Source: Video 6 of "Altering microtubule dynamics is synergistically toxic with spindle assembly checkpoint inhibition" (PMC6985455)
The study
The authors test drug-like compounds on cultured human cells that are aneuploid or that missegregate chromosomes, and follow up on SKI606 (bosutinib), a Src kinase inhibitor. Part of the work asks whether this drug affects microtubules in several cell lines.

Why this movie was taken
It is one of eight movies, in pairs without and with SKI606, from four cell lines (RPE1, HCT116, HT29, SW620). This one shows HT29, a cancer cell line with chromosomal instability, treated with SKI606 (0.5 µM in the matching figure); Video 5 is the HT29 movie without the drug. The cells express EB3-GFP, which labels the growing plus-end tips of microtubules; it is the only marker, shown in greyscale. The matching measurements were made in mitosis, on 20 microtubules per cell. The movie is a single panel of 16 frames; each is a maximum projection of a z-stack, whereas the measurements used individual z-sections. Frame interval and scale are not stated.

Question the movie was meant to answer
How fast do microtubule plus ends grow in an HT29 cell treated with SKI606, for comparison with untreated HT29 cells?

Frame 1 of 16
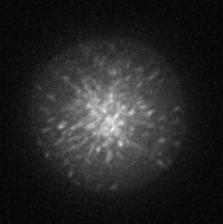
This HT29 cell appears to be in mitosis: it is rounded, and its growing microtubules radiate from a crowded centre toward the cortex instead of running through a spread cytoplasm. In mitotic cells, centrosomes nucleate many of the microtubules and anchor their minus ends, while plus ends face outward and alternate between growth and shrinkage as they search for chromosomes and cortex. EB3 binds the freshly added, GTP-like tubulin near a growing end and leaves as that lattice matures, so each EB3-GFP comet marks a microtubule that is polymerising; shrinking or paused ends go unseen.

Many ends are growing here despite SKI606. Short comets, mostly elongated along radial lines, extend almost to the cell edge, and the densest signal lies centrally, where comets overlap around the probable pole region. A single radial array could be a bipolar spindle seen end-on, but a monopolar array is at least as likely: in the same kind of EB3 assay elsewhere, cells are first held in prometaphase with an Eg5 inhibitor, which leaves the centrosomes unseparated and does not alter growth rates (PMC12373720). Whether that was done here is not stated.

In other work, chromosomally unstable colorectal cancer lines grew mitotic microtubules abnormally fast, which promoted chromosome missegregation (PMC7808936). Tracking comets will show whether Src inhibition alters that rate; one still frame gives no speed, and the effect needs the untreated cell for comparison.

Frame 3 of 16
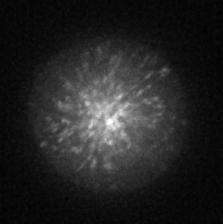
Microtubules keep growing outward while the array as a whole holds its form. By frame 3 almost every comet has been displaced or replaced, yet the radial layout and the cell outline barely change, so individual plus ends advance much faster than the spindle reorganises. From one frame to the next the comet pattern survives well enough to be recognised, shifted outward by about 3% of the cell's width. That shared shift is plus-end polymerisation seen across the whole array.

One peripheral end can be followed throughout: its comet moves outward along a radial line by roughly 8% of the cell's width in two steps and brightens as it nears the cortex. Another comet at the cell edge advances a little and then all but disappears. Its microtubule probably stopped growing or underwent catastrophe there, although leaving the imaged volume would look the same. Comets nearer the centre are too crowded to match singly.

At the centre, a compact EB3 focus now stands out and stays in place through the last two frames. It is probably a centrosome, where new plus ends begin growing close together and EB3 may also accumulate. The number of poles stays open. Growth clearly persists with SKI606, but its rate cannot be put in absolute units without the time and distance scales.

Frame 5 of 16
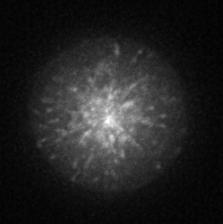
Microtubules keep polymerising outward from one stable organising centre. Near the cortex, two comets on different sides of the cell each appear one short step farther from the centre by frame 5, as expected for plus ends adding tubulin. The bright peripheral comet followed since frame 1 takes one more step, reaches the cell edge at frame 4 and is gone by frame 5, probably because its microtubule stopped growing or underwent catastrophe on arrival. A spot at the opposite edge lasts through the interval but creeps outward at less than half the usual step. That end may be growing slowly against the cortex, or successive ends may be arriving along the same path.

The central focus barely moves, though it looks less compact as streaks splay from it, which fits a centrosome emitting fresh ends in many directions. No second focus separates from it, so an end-on spindle or a monopolar array both remain possible. Comets also reach nearer the cortex on a side that was sparse in frame 3, probably ordinary turnover rather than a change in the array.

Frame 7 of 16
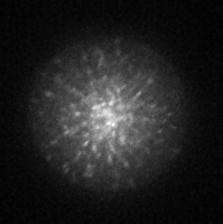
Microtubules are still polymerising steadily under SKI606, and a plus end well inside the cell can now be followed with fair confidence. An elongated EB3 comet midway between centre and cortex moves outward along the same radial line in both steps, farther in the second, keeping its orientation. By frame 7 it has covered about 9% of the cell's width, more than the array as a whole, which advances about 3% per frame, so it is a fast or unusually flat-lying microtubule rather than a typical one. Near the cortex, another comet advances by about the typical step and fades as it reaches the cell edge, while a bright peripheral spot from frame 5 is gone by the next frame. These ends probably stopped growing or underwent catastrophe, though they may have left the imaged volume.

The central signal breaks from one compact focus into several spots. That weakens the earlier reading of the focus as a single centrosome: overlapping young comets probably contribute, or the pole has shifted in depth. No spots separate progressively, so this is not evidence of pole separation.

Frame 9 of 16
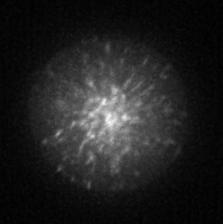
Microtubules are still growing outward under SKI606, and this interval gives another usable track. A peripheral EB3 comet advances along nearly the same radial line in both steps, reaching the cortex by frame 9. Its total travel is roughly a tenth of the cell's width, close to the inner comet followed over frames 5 to 7, but at frame 7 it merges with a neighbour, so its starting point is uncertain. The array as a whole again advances only about 3% of the cell's width per frame. Isolated comets that catch the eye therefore give a rate above the typical one, and growth in depth is missed in every case.

A compact central focus is back in frame 8 and persists, more drawn out, in frame 9, close to its earlier position. That restores some support for a stable centrosome, which I had doubted at frame 7. By frame 9, a few elongated streaks beside it do not point straight back to the focus, and one farther out is curved. They may be bending microtubules, comets overlapping in projection, or ends from another pole, but no second pole clearly separates.

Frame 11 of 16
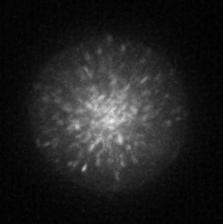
Microtubules go on polymerising toward the cortex at a steady pace, and several ends can now be followed together. A comet that becomes unusually bright and compact in frame 10 advances along its radial line in both steps, covering about 8% of the cell's width. Comets on the opposite side also move outward, by somewhat less, one fading as it nears the cell edge. Differences of this size are expected between microtubules tilted differently in depth, and the array as a whole still advances about 3% per frame, so growth has not slowed. Two other ends already at the cortex dim almost in place and are gone by frame 11, probably by pausing or catastrophe there; one of them is the comet that reached the edge at frame 9.

The central focus spreads into a broader cloud of short streaks while staying near its earlier position, as expected if one pole keeps initiating growth among overlapping comets. The curved streak from frame 9 does not persist, so it gives little support for a bent microtubule or second pole.

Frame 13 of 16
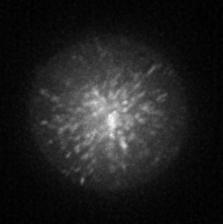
Microtubules are still elongating at a near-constant pace under SKI606. The bright peripheral EB3 comet first noted at frame 10 continues along its path in both steps, then dims close to the cortex. A comet on the opposite side advances by about the same amount. Each covers roughly 8% of the cell's width, within the range of earlier tracks, so I see no slowing. Nearer the centre, a broad bright comet moves only about half as far, mostly in the first step; it may be growing partly in depth, pausing, or be several ends overlapping.

Several ends near one stretch of cortex at frame 11 are gone by frame 13, probably through ordinary turnover.

The main focus sharpens in place, again consistent with a stable centrosome. By frame 13, streaks also splay from a dimmer cluster beside it, reopening the possibility of a second pole in a tilted spindle, although one frame of crowded comets could produce this arrangement by chance.

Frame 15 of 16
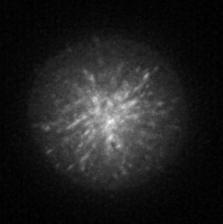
Microtubules keep polymerising at much the same pace under SKI606. One EB3 comet on its way to the cortex advances along a single radial line in both steps, covering roughly 8% of the cell's width, within the range of the earlier tracks. On the opposite side, the bright comet followed since frame 10 finally stalls: having advanced nearly 4% of the cell's width per frame, it moves less than half as far into frame 14, dims at the cortex and is gone by frame 15. This is the clearest case of an end slowing on arrival before its microtubule pauses or undergoes catastrophe. An inner streak keeps nearly the same position in frames 14 and 15, so new ends may be following one another along a shared path.

The main focus splays into streaks in frame 14, then becomes compact again near its earlier position. The neighbouring cluster persists through frames 13 to 15, with comets extending outward from its far side, so a second centrosome close to the first is possible. The cluster is, however, no brighter than other comet-crowded spots at a similar distance from the focus, so overlapping comets could still account for it. The two centres do not clearly separate, so there is no sign of anaphase.

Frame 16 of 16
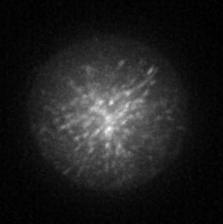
Microtubule plus ends are still elongating at the same pace as the movie closes, so nothing here suggests that growth slows during the recording under SKI606. One EB3 comet nearing the cortex, and another on the opposite side of the cell, each advance about 4% of the cell's width in this single step, matching the earlier two-step tracks. Behind the first, signal lines up along a gently curved path in both frames, probably several ends growing along a shared bundle. Two peripheral comets on another side fade, as expected from pausing or catastrophe at the cortex.

The brightest central spot now lies slightly farther from the neighbouring cluster, which persists. With signal still at the old focus, this is more likely comet overlap than pole separation; a second pole remains plausible but unproven.

The movie shows sustained growth, but whether SKI606 changes its rate requires calibrated tracks and the untreated HT29 cells.

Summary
This HT29 cell is rounded, apparently in mitosis, and builds one radial microtubule array whose inner ends are probably held at one centrosome or two close together. EB3-GFP marks only plus ends that are adding tubulin, so shrinking and paused microtubules go unseen. Elapsed time is unknown, so events are given by frame.

From frame 1 to 16, ends keep growing from a crowded centre toward the cortex despite SKI606. The whole comet pattern shifts outward at every step while the array and cell outline barely change: individual plus ends advance much faster than the array reorganises. Single comets followed in frames 1-4, 5-8 and 10-14 show the same outward growth, and several fade at the cortex, probably through pausing or catastrophe. A central focus stays in place but splays and sharpens repeatedly (compact in frames 3-5, several spots in frame 7, sharp again in frame 12). A neighbouring cluster is visible in frames 13-16, but the two do not progressively separate and no anaphase is seen.

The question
Partly. Averaged over the array, plus ends advance about 3% of the cell's width per frame, with no trend from frame 1 to 16; bright, isolated comets mostly give 3-5%, so following those alone overstates the typical rate. Without frame interval and scale, this cannot become micrometres per minute, and projection hides growth in depth. In the untreated HT29 movie, the same measurement gives about 3.3% of that slightly larger cell's width. If both movies share scale and interval, which is not stated, growth is about 10-14% slower in the treated cell. One cell each cannot separate a drug effect from differences between cells; that requires calibrated tracks from individual z-sections in many cells.

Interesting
1. The array may be monopolar. The untreated HT29 cell also has a single radial array, centred on two steady foci about 9% of the cell's width apart, as unseparated centrosomes would look. In the same kind of assay elsewhere, cells are held in prometaphase with an Eg5 inhibitor (PMC12373720); whether that was done here is not stated. The treated cell has one steady focus, and its neighbouring cluster (frames 13-16) could be a second centrosome or overlapping comets. Confidence: moderate for monopolar, low for the second centrosome. Centrosome and DNA markers imaged in three dimensions would tell.

2. Some ends slow or linger at the cortex before disappearing (frames 3-5, 9-11, 13-15); one drops to less than half its earlier step before vanishing. Cortical contact may stall growth or capture ends; Src could influence this through cortical actin, which is speculation. Confidence: moderate for slowing, low for mechanism. Comet dwell times could be compared with and without SKI606, using membrane and tubulin labels.

3. Signal lines up along a gently curved path toward the cortex in frames 15-16. Several microtubules may grow as a bundle, or branch from existing ones through augmin. Confidence: low, because overlap could mimic it. Faster imaging with labelled tubulin, then augmin depletion, would test this.

